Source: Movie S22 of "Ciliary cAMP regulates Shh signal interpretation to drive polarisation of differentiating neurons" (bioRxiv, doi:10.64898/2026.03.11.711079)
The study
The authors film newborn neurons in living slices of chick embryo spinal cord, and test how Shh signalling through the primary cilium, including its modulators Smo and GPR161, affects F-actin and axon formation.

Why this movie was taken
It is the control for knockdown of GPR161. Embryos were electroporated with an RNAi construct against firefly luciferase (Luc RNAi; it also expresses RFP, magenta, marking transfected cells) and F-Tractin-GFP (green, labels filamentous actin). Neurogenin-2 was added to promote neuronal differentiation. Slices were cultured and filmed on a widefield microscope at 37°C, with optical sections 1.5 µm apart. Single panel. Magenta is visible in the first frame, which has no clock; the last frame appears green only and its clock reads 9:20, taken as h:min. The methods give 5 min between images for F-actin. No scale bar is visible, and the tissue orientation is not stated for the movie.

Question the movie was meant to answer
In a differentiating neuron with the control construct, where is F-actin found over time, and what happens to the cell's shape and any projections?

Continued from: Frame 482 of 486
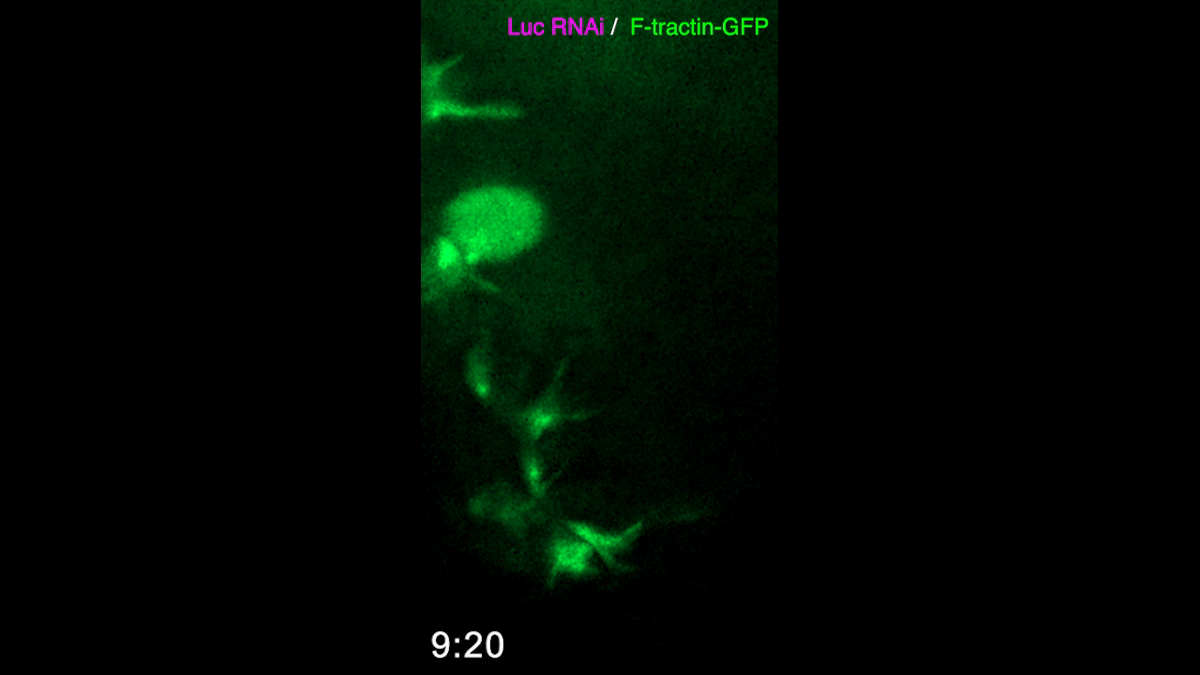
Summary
This newborn neuron selects among projections by continually rebuilding F-actin. Polymerisation and bundling probably push filopodia out, while contraction and disassembly withdraw them; myosin and microtubules are unlabelled. The opening frame, clocked 1:30, already shows projections, so their origin was missed. Near the soma, F-actin formed a fan at 1:40, a spike by 2:25 and a brush at 2:50. This side process stalled, then its dense actin moved outward and it ran out of view at 3:40. Already bent from 3:30, it became wavy at 3:45, shortened to a bead by 4:05 and was gone by 4:15.

The older process remained. Its distal end cycled through stars, wedges and forks, resembling an exploring growth cone, and shifted somewhat farther from the soma early on, with little net advance after about 5:00. Leading limbs extended by 8:25 and again at 9:00–9:15, but neither lasted. The soma closed on the base of the side process by 2:50, then switched between triangular, tapered and rounded shapes. Most of its later shifts were shared with the growth cone, as in slice drift, so sustained translocation is not shown. By 9:20 a second protrusive hub stood midway along the shaft, whose base could no longer be traced.

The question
Partly answered. F-actin concentrates in the distal growth-cone-like region (5:10, 7:50), in changing foci along the shaft, at bases and tips of side protrusions (3:40, 9:20), and briefly at one soma corner (7:25–7:40). The soma's diffuse signal may include unbound reporter and does not map actin filaments. The soma repeatedly tapers toward processes and rounds up. One side process extends and is withdrawn (3:40–4:15), while another persists and explores. That survivor is the likely axon, but no axon marker, scale or traceable base at 9:20 confirms it. Apical detachment and the cilium are not seen, and one control cell cannot show GPR161's effect. In the companion knockdown movie (S23), the neuron loses its long projections and ends rounded; because this control also withdraws a long process and gathers actin at its soma, those features alone do not mark GPR161 loss, whereas keeping one process might.

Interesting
1. The longest side process collapsed within about 35 minutes while the older one survived. The processes may compete for cytoskeletal material or adhesion. I am confident of the withdrawal, but not of competition. Laser-cutting the older process before collapse would test whether the side process is then spared.

2. The soma repeatedly concentrated F-actin at 7:20–8:00 on the side where the withdrawn process had emerged. A retained polarity or adhesion cue might mark that site. My confidence is low, because the soma may have rotated. Imaging the centrosome and membrane, and mapping protrusion sites across many cells, would test this.

3. Shaft actin foci sometimes carried filopodia (3:30, 8:15), and one side filopodium seen at 8:15 was a forked hub by 9:20. Such patches may seed branches, as transient axonal actin patches precede filopodia in cultured sensory neurons, where microtubule entry is needed for a branch (PMC8899016). I am moderately confident of the association but not of a lasting branch. Faster confocal imaging with a microtubule label, plus acute Arp2/3 inhibition, would test patch dependence and microtubule entry.

